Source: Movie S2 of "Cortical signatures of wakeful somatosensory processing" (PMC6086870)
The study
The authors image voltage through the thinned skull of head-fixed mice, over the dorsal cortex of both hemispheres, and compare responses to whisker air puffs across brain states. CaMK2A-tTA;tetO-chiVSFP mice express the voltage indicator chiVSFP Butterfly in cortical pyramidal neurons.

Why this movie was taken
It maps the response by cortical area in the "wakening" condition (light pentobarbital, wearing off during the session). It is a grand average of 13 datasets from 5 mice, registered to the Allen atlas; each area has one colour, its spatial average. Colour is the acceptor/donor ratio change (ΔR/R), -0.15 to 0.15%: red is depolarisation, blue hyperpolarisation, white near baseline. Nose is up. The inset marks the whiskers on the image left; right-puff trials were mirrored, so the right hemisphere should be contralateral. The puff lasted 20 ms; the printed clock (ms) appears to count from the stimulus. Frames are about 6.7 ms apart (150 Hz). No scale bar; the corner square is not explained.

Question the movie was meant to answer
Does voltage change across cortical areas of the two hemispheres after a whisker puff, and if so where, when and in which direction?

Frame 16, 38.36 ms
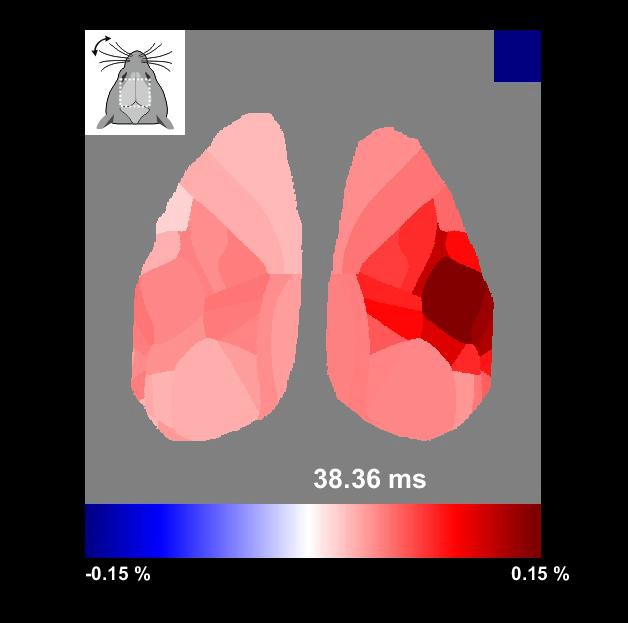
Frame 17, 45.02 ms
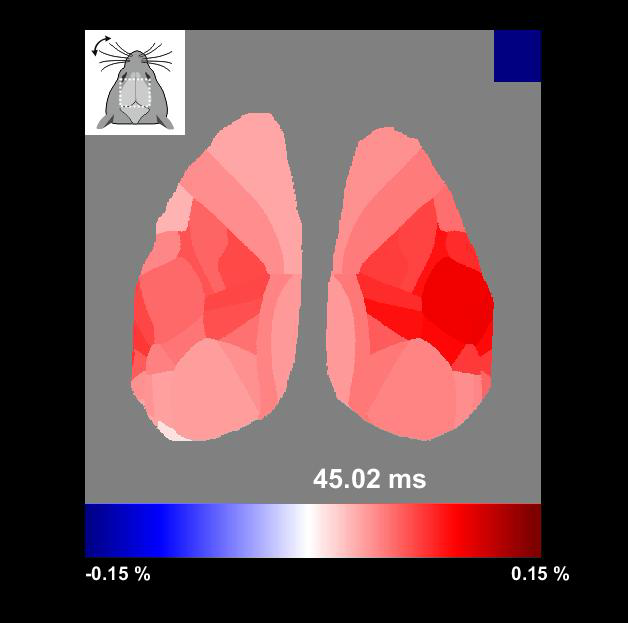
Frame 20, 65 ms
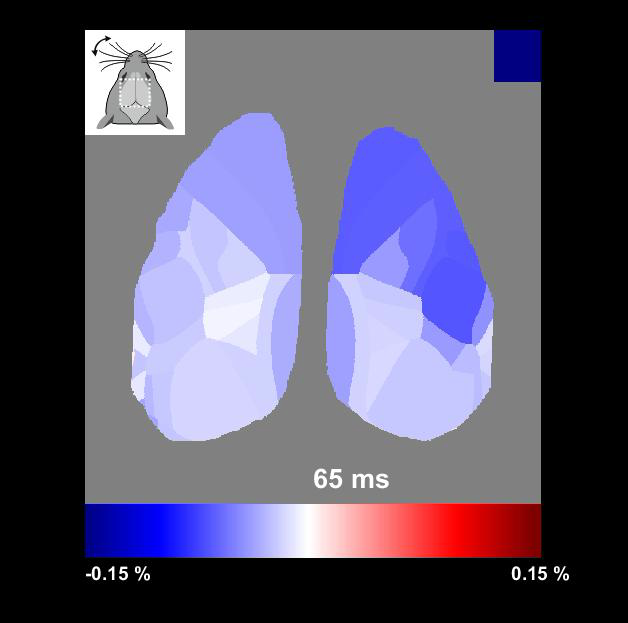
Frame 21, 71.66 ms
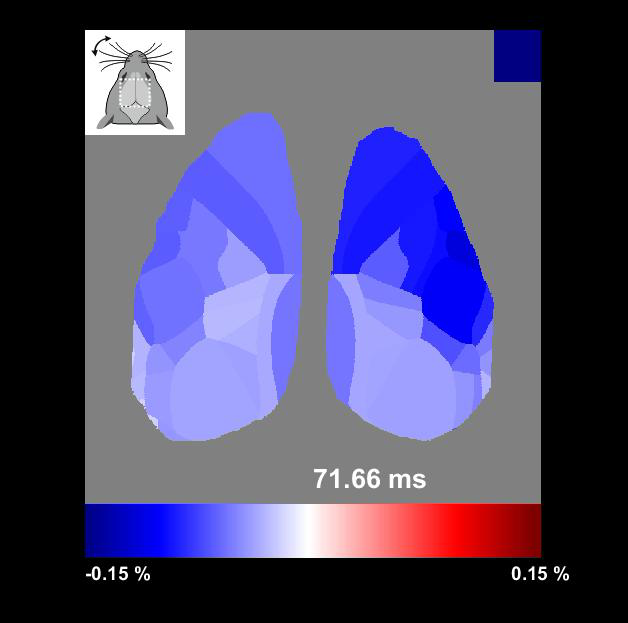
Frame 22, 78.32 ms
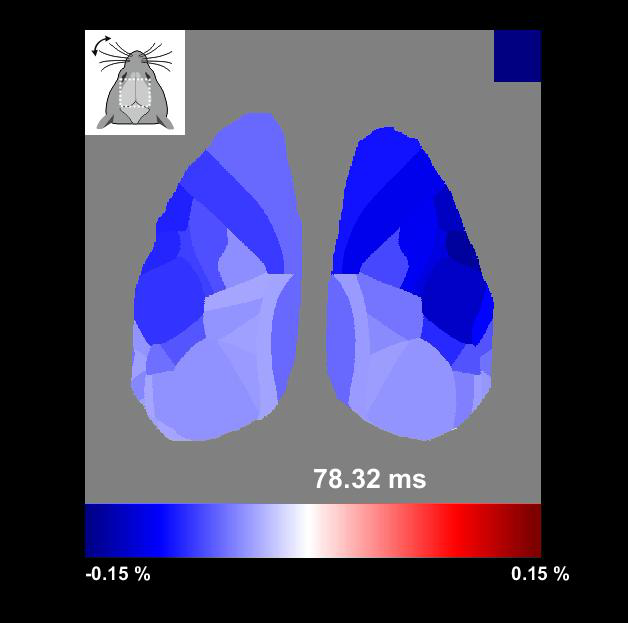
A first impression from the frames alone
The hyperpolarisation turns negative first in frontal and midline cortex, not in the whisker focus. Seen: at 45 ms all areas are depolarised. At 58 ms contralateral secondary motor cortex is the most negative large area, ahead of primary motor and barrel cortex. Ipsilateral secondary motor cortex and both medial retrosplenial strips are already slightly negative, while contralateral trunk and ipsilateral somatosensory areas are still positive. The most negative focus reaches the whisker-face areas only afterwards. Notes 5-6 stress the steep barrel fall and describe a centre on whisker-motor territory, but not this order. Known: intracortical feedback inhibition should be strongest where excitation was strongest, and motor cortex was only moderately excited. Inference: a frontal source, a matrix-thalamus or brainstem withdrawal of drive, or early inhibition of motor cortex may start the undershoot, with barrel cortex joining later. A simpler reading is that motor cortex crosses zero early only because its peak was low, but ipsilateral somatosensory areas with a similar 45 ms level are still positive.

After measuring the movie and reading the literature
Motor cortex dips below baseline slightly before barrel cortex
After a whisker puff in lightly sedated mice, averaged voltage in secondary motor cortex drops below baseline about 3 ms before the opposite-side whisker area, mainly because a small motor excitation is followed by a proportionally large dip, while on the puffed side motor and midline areas do seem to turn down earlier.

A whisker puff excites the opposite barrel cortex, then most of dorsal cortex; under light sedation a brain-wide dip below baseline follows. The first reader saw the dip turn negative first in frontal and midline cortex. The test this most needs, timing across mice, cannot be run: the movie is one grand average.

The frontal part is there. At 58 ms contralateral secondary motor cortex is the most negative large area (-0.030%; barrel -0.020%). It is first of 16 contralateral areas to cross zero in the area map and in its pixel version, Movie S1, about 3 ms before barrel cortex. The contralateral midline part is not: dorsal retrosplenial cortex leads barrel by 0.7 ms, within noise.

Crossing first need not mean starting first. On the area map barrel cortex has lost a third of its peak at 45 ms while motor cortex has lost 3-4%. This is not decisive: in Movie S1, where bright barrel pixels clip, secondary motor reaches half-peak 0.8 ms before barrel. What best orders contralateral crossings is dip size relative to excitation (rho -0.92; -0.83 in S1), not peak alone. Amplitude-only models with two or three components leave secondary motor cortex no lead; a one-component model does. I therefore favour a disproportionate motor dip over a frontal initiator.

Brain state is a serious second contributor. Late wakening trials have almost no barrel dip (Figs S2A, S5B), while motor cortex still dips. Subtracting an awake share of 20% abolishes the contralateral lead and 30% reverses it.

The puffed side is different. Ipsilateral secondary motor, primary motor and dorsal retrosplenial cortex reach half-peak 3-4 ms before ipsilateral barrel cortex and cross zero earlier than amplitude models predict in 18 of 18 fits, all from one dataset. Spread of light across the midline does not fit, because the motor parts nearest the midline cross last. But the earliest crossings sit at the outer front margin of the window, so an edge effect remains possible, and peak height also orders ipsilateral areas (rho 0.78).

The paper reports motor-first hyperpolarisation in awake mice and calls wakening cortex-wide. Fig. 5B plots the wakening traces without comment on order; map figures skip 52 and 58 ms. My searches found no separate report. What remains new is a compressed, mainly ipsilateral version of a known order. Mechanism is untested.

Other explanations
1. State mixture as a major contributor to the contra MOs lead, about 50% (it can act together with the main account). For: contra-barrel hyperpolarisation is near 0 in roughly the last third of wakening trials (Fig. S2A; Fig. S5B) while MOp stays negative. Subtracting an awake-movie share makes MOs and BFD equal at about 20% (53.6 v 53.5 ms) and reverses them at 30% (54.0 v 52.0). Against: awake averages only stand in for late wakening trials. The ipsi MOs-before-BFD order survives all seven shares tried (0-30%), though it shrinks from 4.9 to 2.6 ms. The ipsi model fits were not repeated after this subtraction.

2. Low peak alone. Contra, about 5%: VISp and RSPagl have motor-like peaks but cross 4.5-6 ms after MOs and MOp and dip less than half as far. Ipsi, about 25%: peak orders crossings well, but RSPd, MOs and MOp also lead after peak normalisation.

3. A frontal source or early withdrawal of thalamic or brainstem drive, about 12%. For: ipsi residual; awake sequence. Against: on the area map contra BFD begins repolarising first.

4. Edge, vessel or motion artefact, about 15% frontal and 25% midline. For: crossings are earliest at the outer/anterior window margin, and vessel patterns and a bright frontal rim appear from about 78 ms. Against: vessel pattern is weak at 58 ms; the inner third of contra MOs still leads BFD.

5. Light spread across the midline into ipsi medial areas, about 5%. Against: within ipsi MOs and MOp the part nearest the midline crosses last.

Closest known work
Nearest: PMC6086870 (source, opened). Same indicator and stimulus; reports motor-to-sensory hyperpolarisation order in awake mice. Left as new: a compressed version of that order in the wakening average, the ratio account of the contra side, and the ipsi MOs/MOp/RSPd lead.

PMC8285666 (passages opened): whisker cue followed by rapid suppression of orofacial sensorimotor cortex. Differs: trained licking mice, calcium and spikes, secondary motor cortex excited.

PMC10167893 (passages opened): barrel cortex and POm recruit PV feedforward inhibition in vibrissal M1. Slice study, no area timing.

PMC5401891 (passages opened): GEVI slow-wave motifs under barbiturate. Spontaneous waves, not an evoked undershoot.

PMC10570354 (passages opened): JEDI-1P awake whisker responses in motor and sensory cortex; no undershoot order in passages read.

PMC8410938 and PMC8055070: search hits, not opened.

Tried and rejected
- Low peak as sole cause on the contra side: rejected by peak-matched areas. Not rejected as firmly on the ipsi side.
- Contra RSPd leading BFD: within noise.
- BFD clearly starting its fall before MOs: holds on the area map, not on the 50%-fall measure in Movie S1, so narrowed.
- Light spread across the midline: gradient runs the wrong way.
- Vessel pattern as source of the 58 ms map: weak until 78 ms; a window-edge effect is not excluded.
- Display noise: cannot remove the contra MOs lead but says nothing about animals.
- Per-mouse, per-dataset, per-bin area timing: not possible from these files.

